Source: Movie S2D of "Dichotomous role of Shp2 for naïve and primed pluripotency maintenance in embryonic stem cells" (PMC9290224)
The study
The authors ask what the protein Shp2 (a tyrosine phosphatase and signalling adapter encoded by the gene Ptpn11) does in mouse embryonic stem cells kept in different pluripotent states and culture media.

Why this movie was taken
It is one of four matching movies comparing wild-type and Shp2-knockdown (KD) cells in two media, LIF + 2i (LIF plus inhibitors of Mek1 and Gsk3β) or LIF only. This one shows KD cells, with stable knockdown of Ptpn11, in LIF without the two inhibitors. The cells are OG2 mouse embryonic stem cells carrying GFP under an Oct4 promoter that lacks its proximal enhancer; GFP (green) reports the naïve pluripotent state. It is a single fluorescence panel of one field in a live-cell imager, one image per hour. The printed clock runs from 0 to 57 h in this file (the label gives a total of 70 h). Scale bar 250 µm.

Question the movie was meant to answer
What happens over time to the GFP signal and to the growth and shape of Shp2-knockdown cells cultured in LIF without the two inhibitors?

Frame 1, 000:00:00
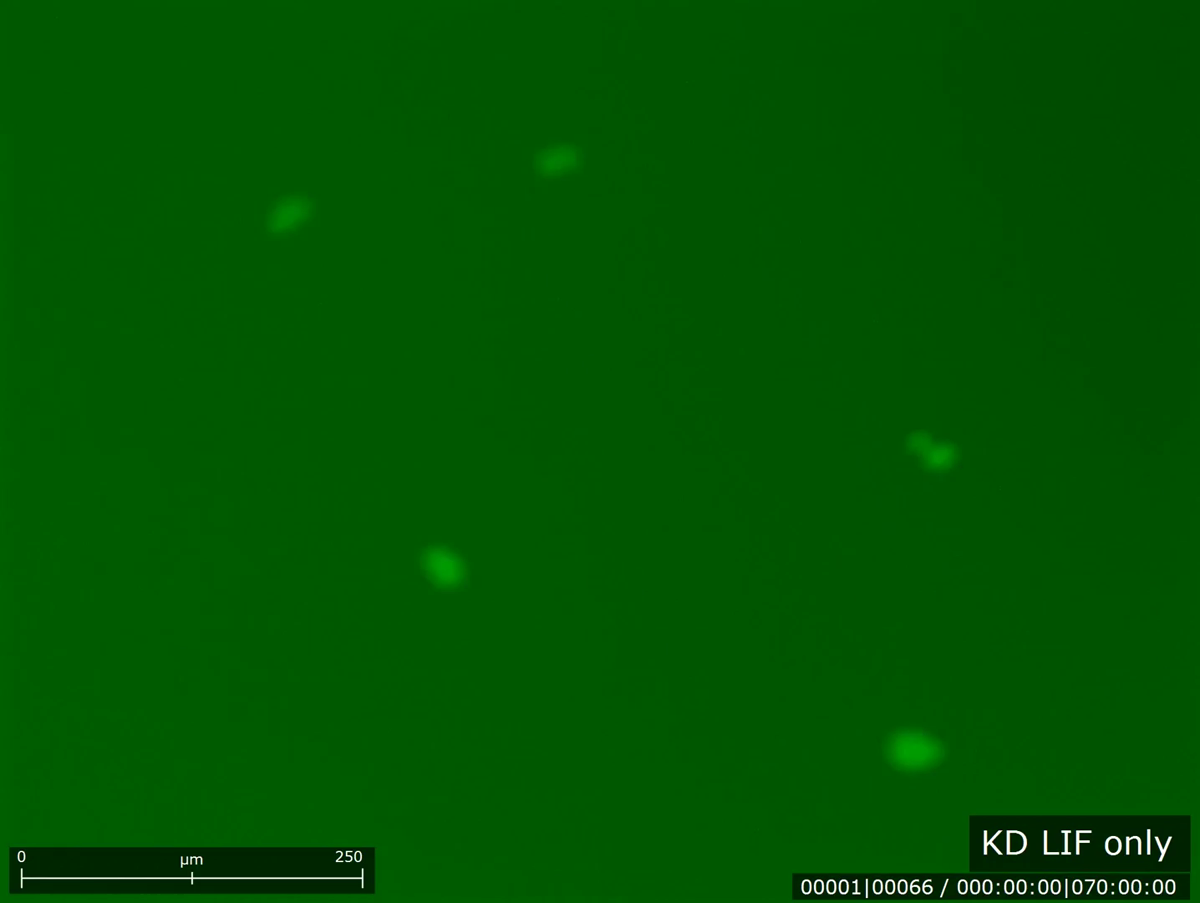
These mouse embryonic stem cells hold naïve pluripotency by balancing opposing signals. LIF, acting through its receptor and gp130, activates Jak and Stat3, which sustain the naïve transcription network, while Fgf–Ras–Erk signalling pushes cells toward differentiation. In other work, Shp2 docks on gp130 and on Fgf-receptor adapters, promoting Erk activation and restraining Stat3. The 2i drugs block Mek1, upstream of Erk, and Gsk3β, which stabilises β-catenin. Without them, these cells must rely on LIF and whatever their reduced Shp2 changes. The experiment therefore asks whether losing Shp2 can partly replace the drugs, keeping the Oct4 distal enhancer, and so GFP, active. GFP is usually long-lived, so its loss could lag behind enhancer shutdown, and dilution by division could also dim it.

At the start, the culture is sparse: five separate GFP-positive spots show that the enhancer is, or recently was, active in these cells. Most spots are about 25–40 µm long, probably single cells or clusters of a few cells, too blurred to count. One is a touching pair of unequal brightness, perhaps recent sisters or neighbours. The signal varies between spots, which may reflect reporter level, cell number or focus. No large colonies are visible yet; GFP-negative cells would be invisible here.

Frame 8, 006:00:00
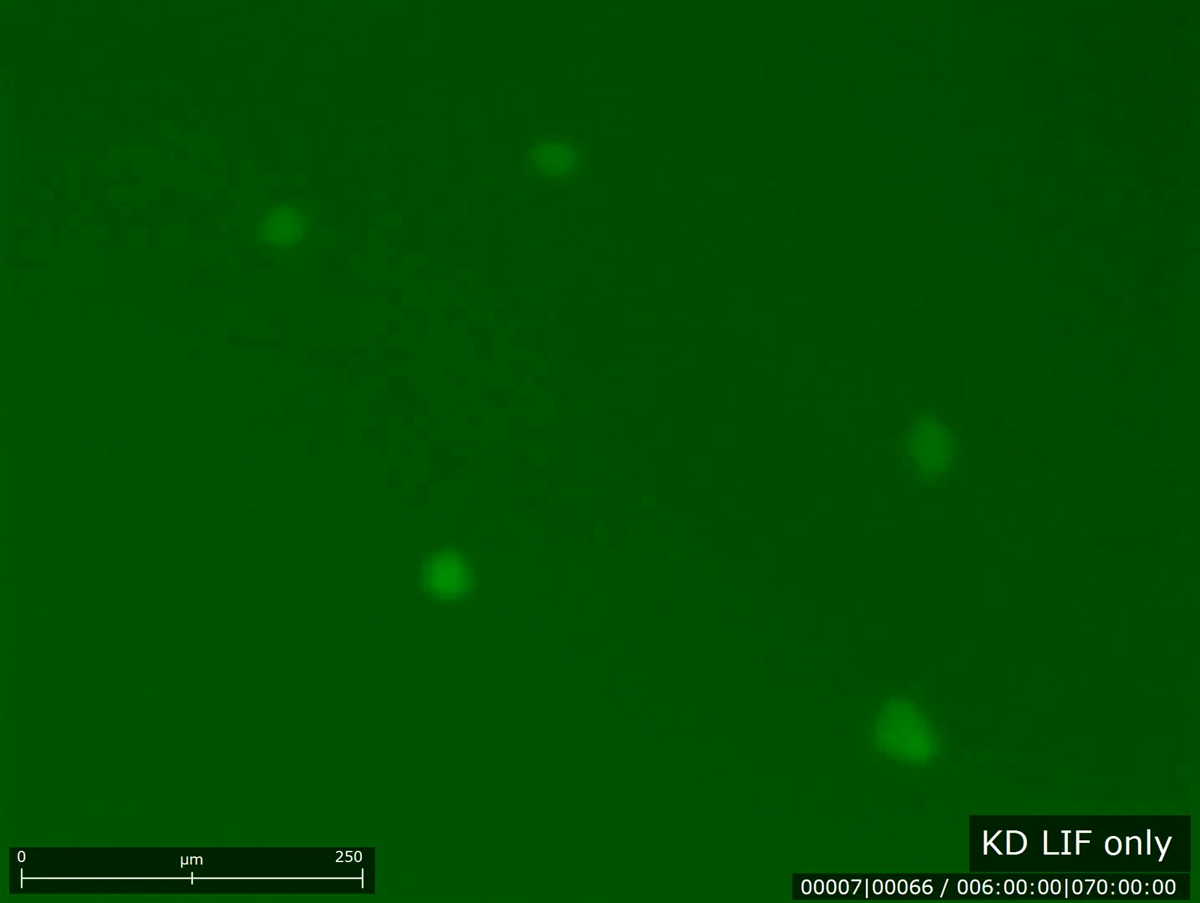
The knockdown cells are settling, rearranging and already beginning to grow within their small groups, and all five remain GFP-positive near their original sites. The unequal pair joins into one smooth mass within the first hour and stays joined, probably through E-cadherin contacts, which in other mouse ES cells hold young colonies together. The largest spot broadens and changes outline, consistent with spreading, growth or rearrangement of its cells. The central spot is briefly bright and two-lobed at 1 h, then rounded by 3 h: this could be a division whose daughters stayed together, but two neighbours in sharper focus would look similar.

Every group now covers more area, by roughly 25–60%. GFP per unit area weakens modestly in several, most clearly in the former pair, yet the summed GFP of each group rises by about 15–40%. Spreading over a larger area, or focus drift, therefore explains the dimming better than protein loss does. Six hours is only half an ES cell cycle, so the rise fits early growth with GFP still being made, and there is no sign yet of naïve-state exit.

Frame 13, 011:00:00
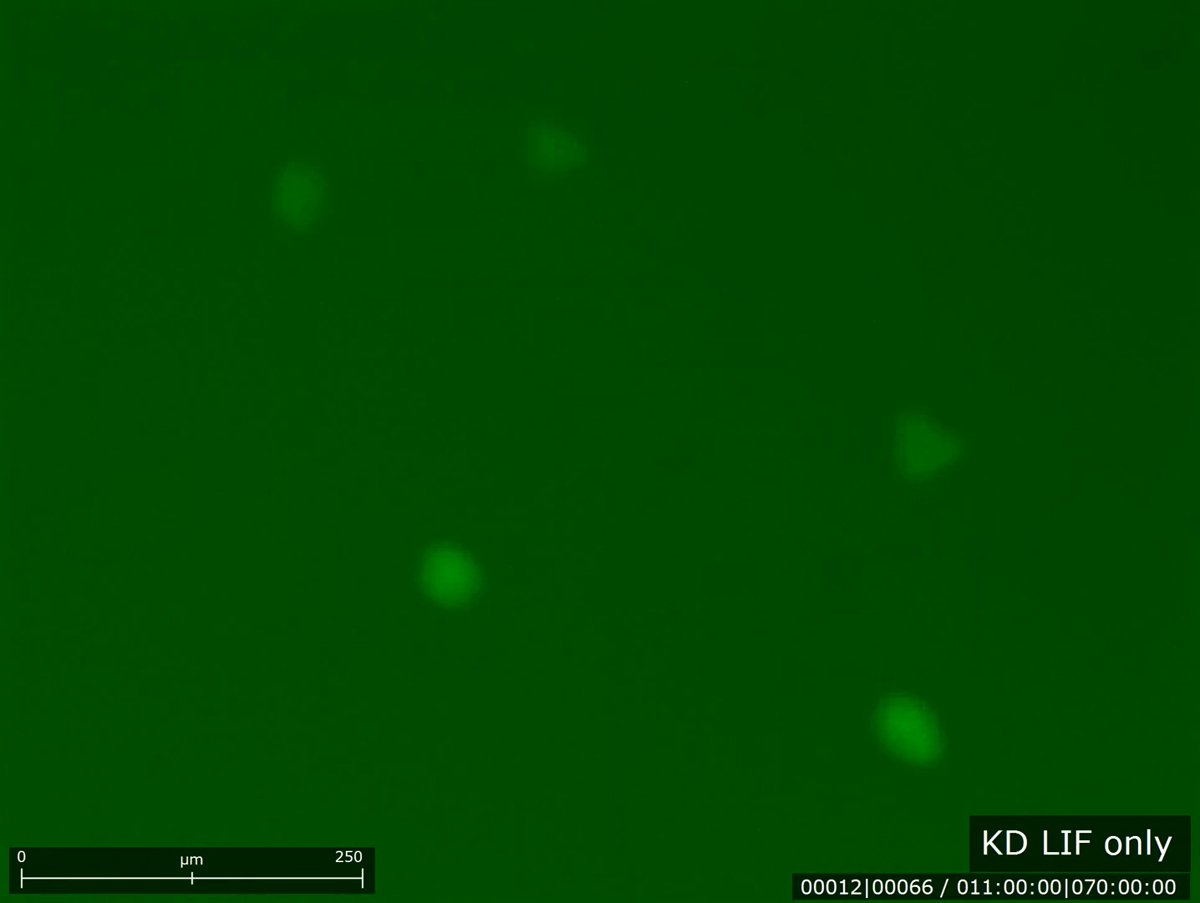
The five groups are starting to diverge. The central and largest groups stay compact and GFP-bright while enlarging, the central one by about 40%, consistent with growth and with naïve-type cell contacts, though cell numbers remain unreadable. The two upper groups dim by about a fifth per unit area as they broaden; the right-hand one loosens but barely dims. The upper-left group moves most: it is narrow and bright at 7 h and puts out short points at 8 h, then spreads into a larger, fainter patch about 25 µm from its 6 h position. It therefore appears motile, probably through actin-driven protrusion and changing adhesion.

Small bright bodies at the edges of the right-hand and upper-right groups at 10 h are gone by 11 h, leaving the right-hand group broader and triangular. These could be cells rounding for mitosis and then flattening, or dying or briefly in-focus cells.

The summed GFP rises in every group, including the two that dim, by about 15–45% in five hours. Dimming in the upper groups thus reflects the same or more GFP spread over a larger area, so the movie gives no evidence of enhancer shutdown; all five retain GFP.

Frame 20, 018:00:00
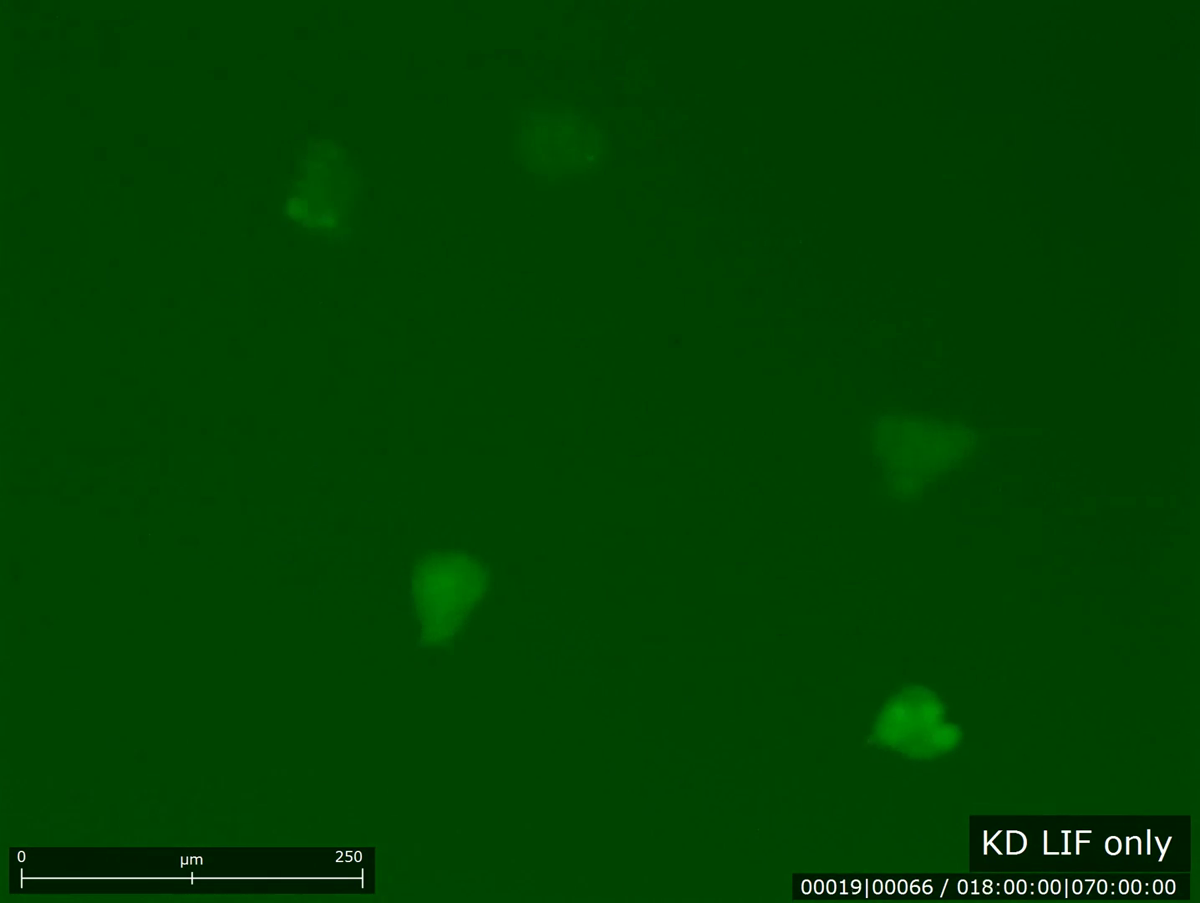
The knockdown cells now spread and enlarge at all five sites, and the rounded form of the central group proves temporary. It develops a point at 12 h and extends steadily into a teardrop about 65–70 µm long, while the right-hand group widens into a three-cornered patch about 80 µm across. Such corners suggest actin-driven protrusion anchored by substrate adhesion, pulling against the cell–cell contacts that hold each group together. In other work, ES cells without 2i also flatten, so this shape alone does not show exit from naïvety.

The largest group broadens more smoothly, then at 18 h resolves into several bright lobes with a notch, probably individual cells rounding or shifting. It brightens while growing, suggesting continued GFP synthesis. The two upper groups dim as they expand, but their summed GFP still rises about 1.4–1.5-fold in seven hours, as in the other groups and close to what a half-day cycle would add. Thinning and spreading therefore explain their faintness, and enhancer shutdown is not needed.

Small bright bodies appear at the upper-left group's edge at 18 h; they could be mitotic or dying cells, or sharper focus.

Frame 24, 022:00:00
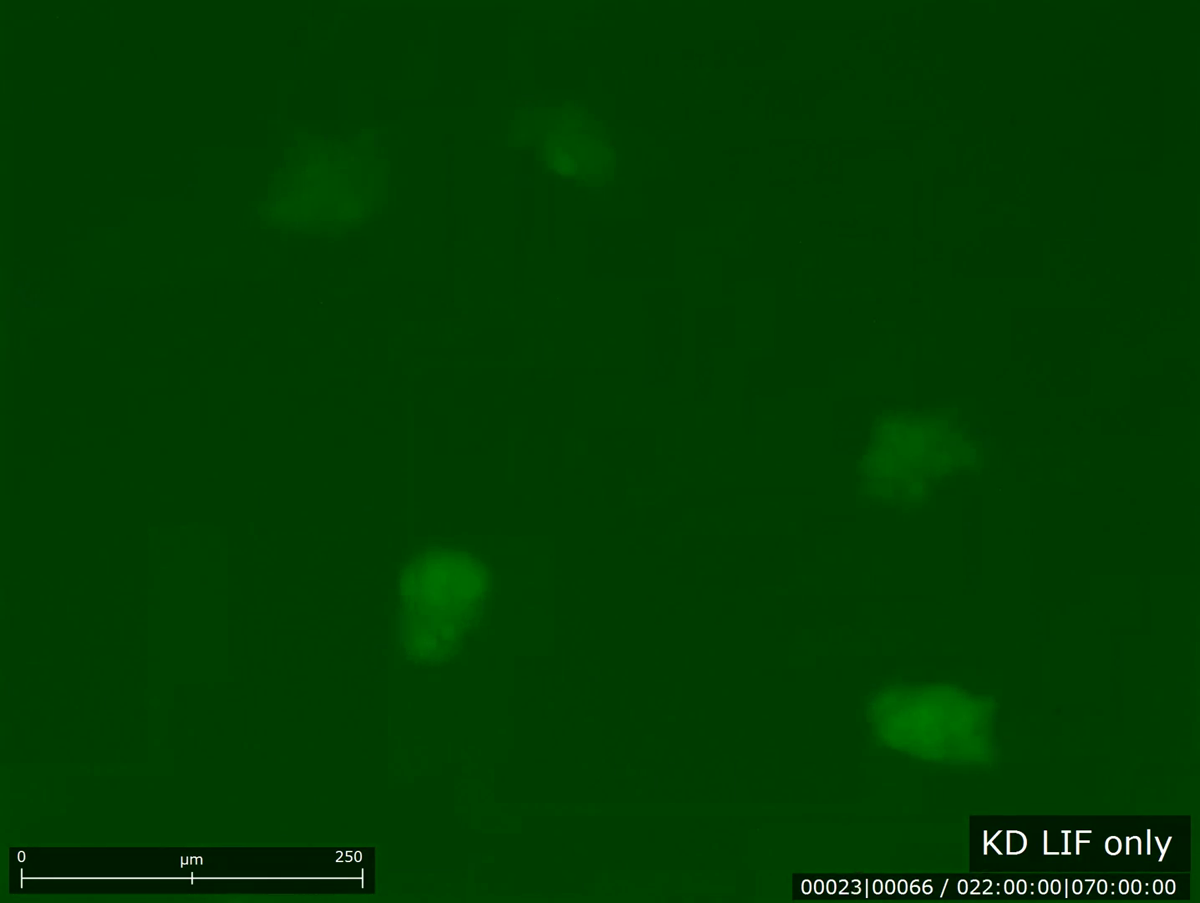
The knockdown cells keep growing and spreading, probably through division. The largest group closes its notch within an hour, then flattens from a dome into a cornered patch about 90 µm long, up from about 65 µm at 18 h. The central group lengthens to about 85 µm and becomes lumpier.

In the right-hand group, several bright rounded bodies appear at 21 h and merge into a fuller patch by 22 h. The upper-left group's bodies likewise disappear by 20 h, leaving it much broader. This respreading favours mitotic rounding over death. The right-hand group's two episodes, at 10 and 21 h, fit one ES cell cycle, and descendants of one founder could divide nearly together.

Such brightening and fading within an hour is too fast for GFP turnover, so rounding, thickness or focus must alter apparent brightness. Dimness in spread cells therefore remains weak evidence of enhancer shutdown. All five groups retain GFP, and the upper-right one now has a brighter, compact part.

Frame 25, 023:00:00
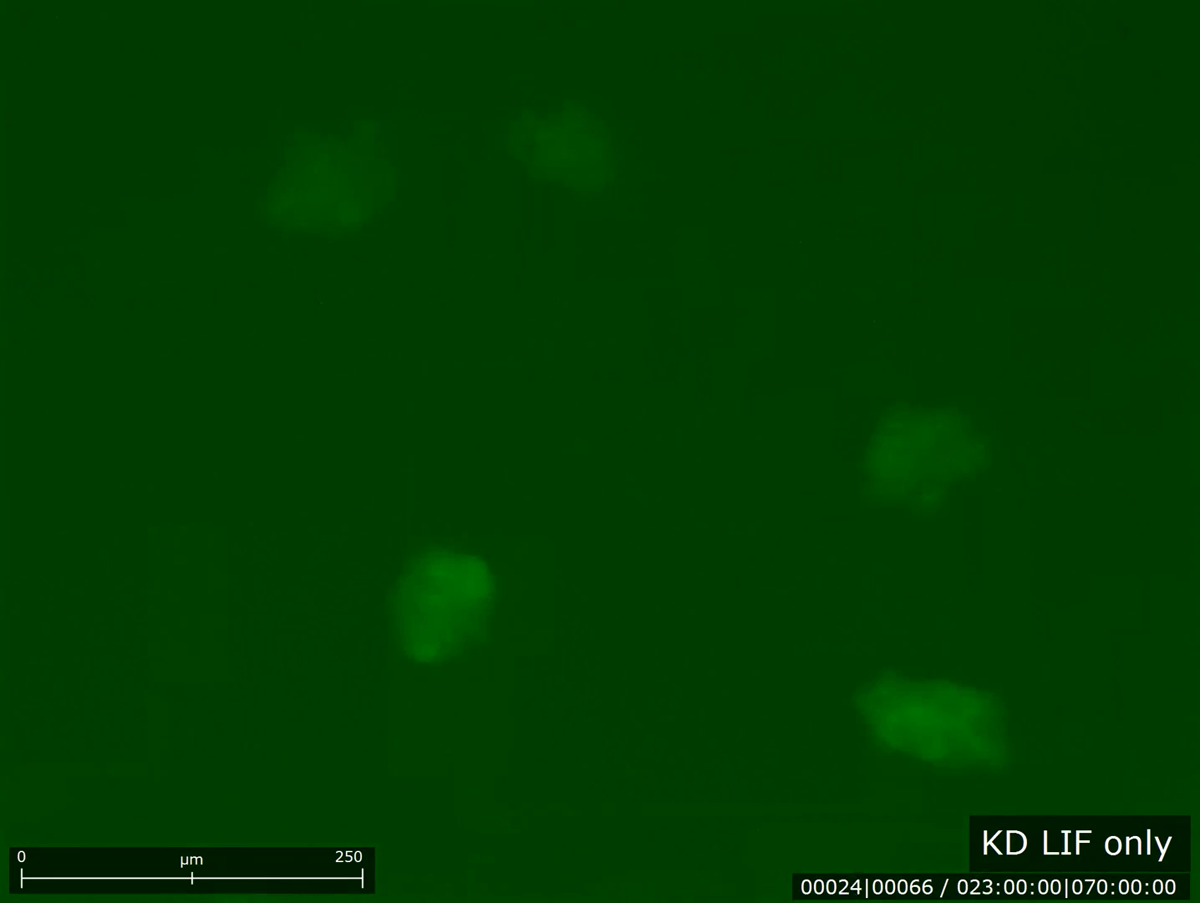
The knockdown cells are mainly flattening outward this hour. The largest group stretches from about 90 to 110 µm, pushing out corners at both ends while its body dims slightly. A half-day cell cycle would add only about 6% more cell mass in an hour, so most of this gain is probably actin-driven spreading, which thins the group and lowers its apparent brightness without any loss of GFP.

The central group instead fills out its narrow tail, turning from a teardrop into a fuller oval with bright spots at opposite ends. Its cells are probably rearranging while contacts keep the group together; the bright spots could be rounded or thicker cells. The right-hand group also fills in between its corners, continuing the respreading seen after 21 h.

The upper-right group's brighter, compact part is gone, leaving an evenly faint patch, so it was transient, perhaps a rounded cell or sharper focus rather than renewed enhancer activity. All five groups still carry GFP.

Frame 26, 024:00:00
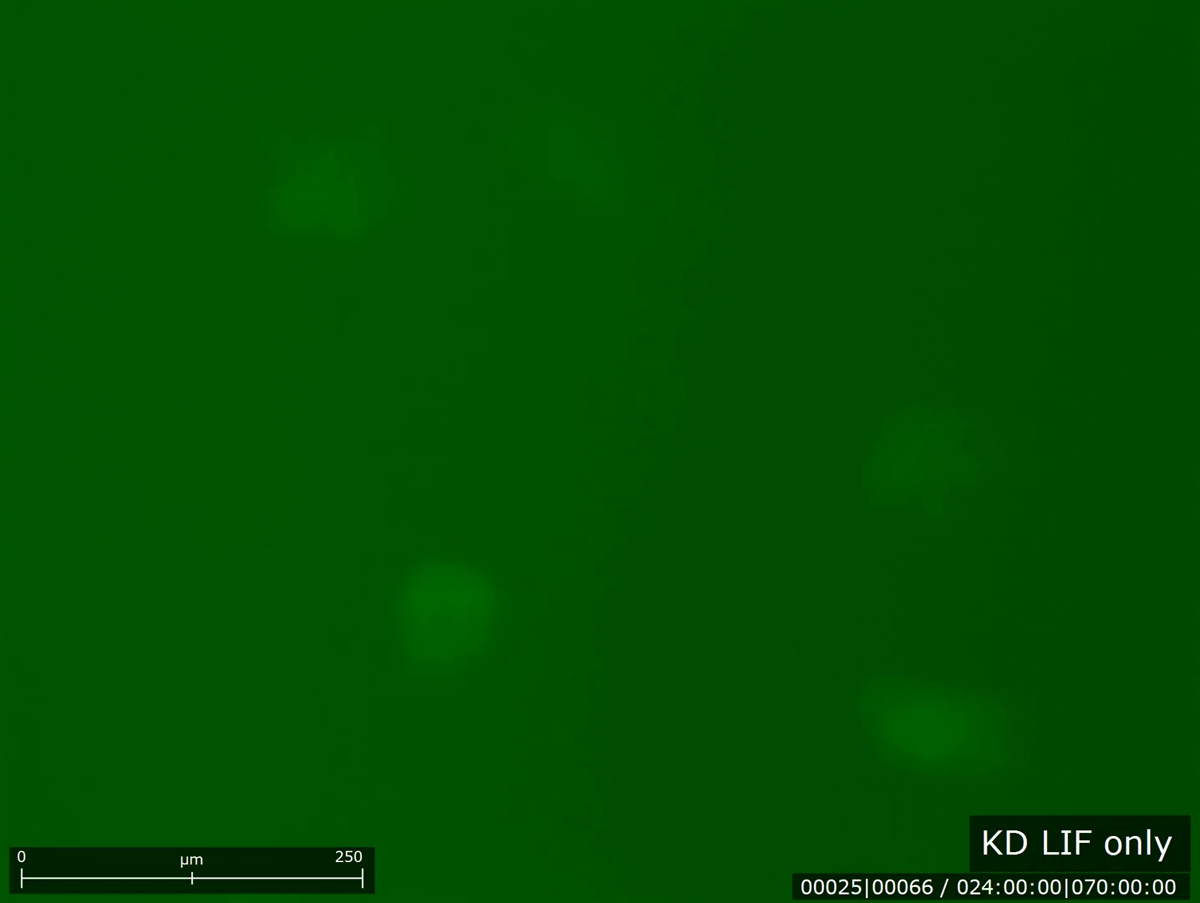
The knockdown cells probably did not change their pluripotent state this hour. All five groups fade and blur together while the cell-free background brightens, most on the left. Enhancer shutdown could not do this: it would not raise the background, and stable GFP, with a typical half-life of about a day, would lose only a few percent in an hour even if synthesis stopped completely. In two matching cultures, wild-type cells in LIF only and knockdown cells with 2i, the background also jumps at the 24 h image, but their cells stay sharp. A shared step such as fresh, autofluorescent medium is therefore the likely cause of the glow, with a focus shift added in this field; neither is shown directly.

The groups keep roughly their sites and extents, so there is no sign of mass detachment or death. The largest group retains a brighter core within a faint skirt, as expected if its cells are piled thicker in the middle and spread thin at the edges. The central group's end spots and the largest group's sharp corners are no longer resolved, but blur alone could hide them. The upper-right group is now barely detectable, so its GFP state cannot be judged here.

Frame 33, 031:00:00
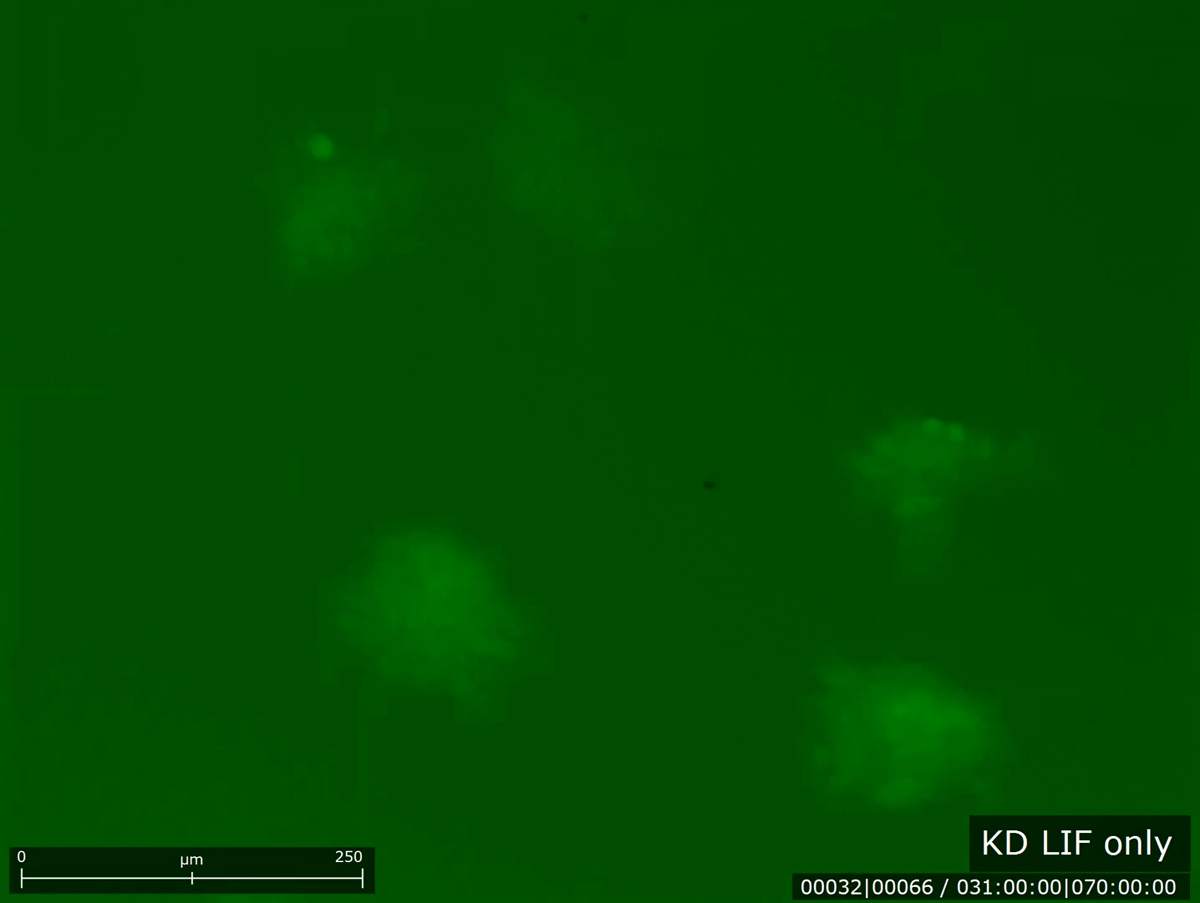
The knockdown cells are growing and spreading outward while the enhancer probably stays active. All five groups regain contrast by 25 h, confirming that the 24 h fade was optical. The largest group reaches about 140 by 110 µm and the central group loses its smooth oval outline for a frayed skirt around a brighter core. Both cover at least twice their 23 h area, while their summed GFP rises about 1.7–1.9-fold. A half-day cycle would add about 1.6-fold more mass over those eight hours, so division with continued GFP synthesis can account for the GFP, while flattening and edge-cell protrusion supply the extra area.

The right-hand group carries a side arm from 25 h, extends a second arm from about 27 h and becomes T-shaped. The upper-right group spreads to about 125 µm and is faint, but its summed GFP also rises, so thinning explains its faintness better than reduced expression.

Rounded bright cells appear in the right-hand group at 25 h, at the largest group's edge at 28 and 29 h, in the upper-left group at 29 and 30 h, and in the right-hand group again at 31 h. Most last an hour or two, fitting mitotic rounding, but their scatter across hours gives little support to synchronous division, and individual deaths remain possible.

